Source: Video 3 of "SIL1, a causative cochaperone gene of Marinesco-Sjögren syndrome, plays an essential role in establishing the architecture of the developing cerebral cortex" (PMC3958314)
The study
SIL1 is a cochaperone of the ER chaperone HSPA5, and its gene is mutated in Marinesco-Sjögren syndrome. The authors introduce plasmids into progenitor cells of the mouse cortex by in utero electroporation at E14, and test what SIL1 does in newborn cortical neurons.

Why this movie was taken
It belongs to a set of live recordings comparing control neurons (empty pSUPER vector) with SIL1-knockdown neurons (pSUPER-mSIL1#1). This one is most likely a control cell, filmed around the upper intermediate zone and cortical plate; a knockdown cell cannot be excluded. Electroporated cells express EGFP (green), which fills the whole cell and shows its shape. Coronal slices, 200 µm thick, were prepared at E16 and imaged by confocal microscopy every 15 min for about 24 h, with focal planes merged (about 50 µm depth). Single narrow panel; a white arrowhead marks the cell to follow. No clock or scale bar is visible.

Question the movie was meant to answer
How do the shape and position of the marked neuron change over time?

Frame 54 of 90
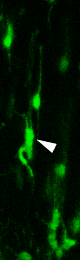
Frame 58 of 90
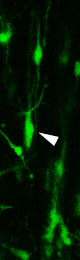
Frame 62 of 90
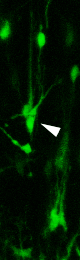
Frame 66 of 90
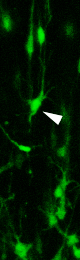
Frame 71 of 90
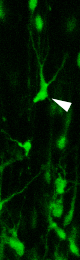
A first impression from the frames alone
A paused neuron may change lanes onto the track of the cell that overtook it. Seen: after the passing neuron moves ahead, its thin trailing strand stays beside the arrowhead soma (frames 51-62). From about frame 56 the arrowhead cell grows an oblique branch across that strand. Cytoplasm fills the branch (frames 62-66) and the soma moves obliquely into it. By frames 66-69 its pia-directed arm lines up with the passing cell and reaches toward that cell's rear. The original straight route is taken by another neuron. Inference: the branch may have found a new substrate, either the passing cell's trailing process or the radial fibre it used, and recruited the soma onto it. Branching would then be route selection, not only unstable polarity. Earlier notes treated the oblique branch as general exploration.

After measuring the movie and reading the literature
Stalled neuron sidesteps into a new side branch
In one movie, a SIL1-depleted brain neuron that had stalled moved its cell body sideways into a side branch and carried on along a new path, but where the two could be told apart that path ran beside, not along, the thin tail of the neuron that had just passed it, and a branch was already reaching that way before the tail was there.

Whether the passing neuron caused the sidestep cannot be tested here: depth is merged, glia are unlabelled and nothing was ablated. This is one event in one cell.

The movie is not a control. Its frames match Fig 9F, lower panel, the SIL1-knockdown neuron of Video 6. The paper says such neurons lose the leading process, become multipolar-like and turn bipolar again.

The core of the observation holds. The marked neuron stalls from about frame 39. A bipolar neighbour overtakes it in frames 47-55 and leaves a thin strand. An oblique branch of the marked cell crosses that strand, thickens and takes in the soma, which moves from x 29.5 to 44.3 between frames 62 and 72. A dimmer follower, hidden within the marked soma in frames 52-61, leaves along the old straight route; brightness supports that the two were not confused.

Three details weaken the claim that it moved onto the overtaker's track. A thin branch with the same course is already present in frames 48-51, before a trailing strand exists there; frames 52-54 hide whether it persists. The new arm is a separate ridge 3-5 pixels from the strand in frames 63, 64 and 66, although later frames do not resolve the two. The winning prong then passes 7-10 pixels to the right of the overtaker's soma.

Counts cut both ways. Of four sideways captures I noted, two lay beside a visible strand (this one and sd6) and two did not. This partly meets the first reader's refutation test, but it is no census and unlabelled fibres could have been present each time. Against my reading, of three main branches after frame 56, the one that won is the one that crossed the strand.

The sd6 case, also knockdown, is a loose repeat found after the fact. Neither control marked cell (sd5, sd7) made an abrupt sidestep in sampled frames, judged by eye, and the sd5 cell did show a forked leading process. So I claim nothing about SIL1 as the cause.

The best reading, about 60%, is that this neuron chose among exploratory branches and so entered an adjacent radial corridor without needing the neighbour's track as a cue. Recruitment by the neighbour's process or fibre, or displacement by the follower, remains possible. Branched migration and switching of glial fibres are already described (PMC7822038; PMC7527468). What is left as new is the sequence in this one cell.

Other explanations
(a) Recruited by the overtaker's trailing process (about 6%). For: the branch crosses it, it is the only branch of 3 to win, sd6. Against: earlier branch at f48-51, offset 3-5 px, winning prong 7-10 px beyond the overtaker, 2 of 4 captures without a strand. Not tested: contact in depth, ablation.

(b) Recruited by the radial fibre the overtaker or an earlier cell used (about 9%). For: the early branch crosses the overtaker's lane; the final leading process (x 47-49) fits an earlier right-hand cell's trailing process (x 46-49, f56-66). Against: lanes are only about 8-10 px apart, so chance matches are easy; glia unlabelled, no chance rate measured.

(c) Displaced by the follower climbing through its route (about 12%). For: it overlaps the marked soma in f52-61, just before the sidestep, and leaves at x~30. Against: branch course already present at f48-51; depth unknown.

(d) Identity swap in the overlap (about 3%). Against: brightness differs by about 45 levels, but depth can change brightness and the follower has one clean frame before.

Remainder (about 10%): mixtures or causes not visible here.

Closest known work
Nearest: PMC7822038 (opened, passages): p35-deficient neurons use 'branched migration' and fail to pass earlier neurons; ferret neurons switch between radial glial processes more often than in mice; Memo1-mutant neurons seem to follow glial side branches. Same: branch-led migration and fibre switching. Left as new: only the close sequence of overtaking, branching and sidestep in one SIL1-knockdown mouse neuron, with cause unknown.
PMC3958314 (source, opened): same cell and shape change; no route choice.
PMC7527468 (opened, passages): branched leading processes linked to lateral dispersion, in ferret and less in mouse (cites Martínez-Martínez 2019, Gertz & Kriegstein 2015; neither opened).
PMC7596244 (opened, passages): primate neurons with multibranched shape and tortuous paths.
PMC3904877 (opened; no match for 'branch', 'detach', 'overtak', 'preceding').
PMC4231986 (search abstract only): multipolar cells extend and retract processes and move sideways.

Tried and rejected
Slice drift as the cause: rejected. Identity swap: unlikely by brightness, not excluded. Arm lying on the strand: not so in f63, f64, f66 in projection; unresolved in several later frames. Branch reaching that way only after the overtaking: rejected, though continuity through f52-54 is unseen. Not run: tracking of control cells, a full count of sideways shifts, a chance rate for lane matches. Cannot be run: depth, glial contact, ablation.

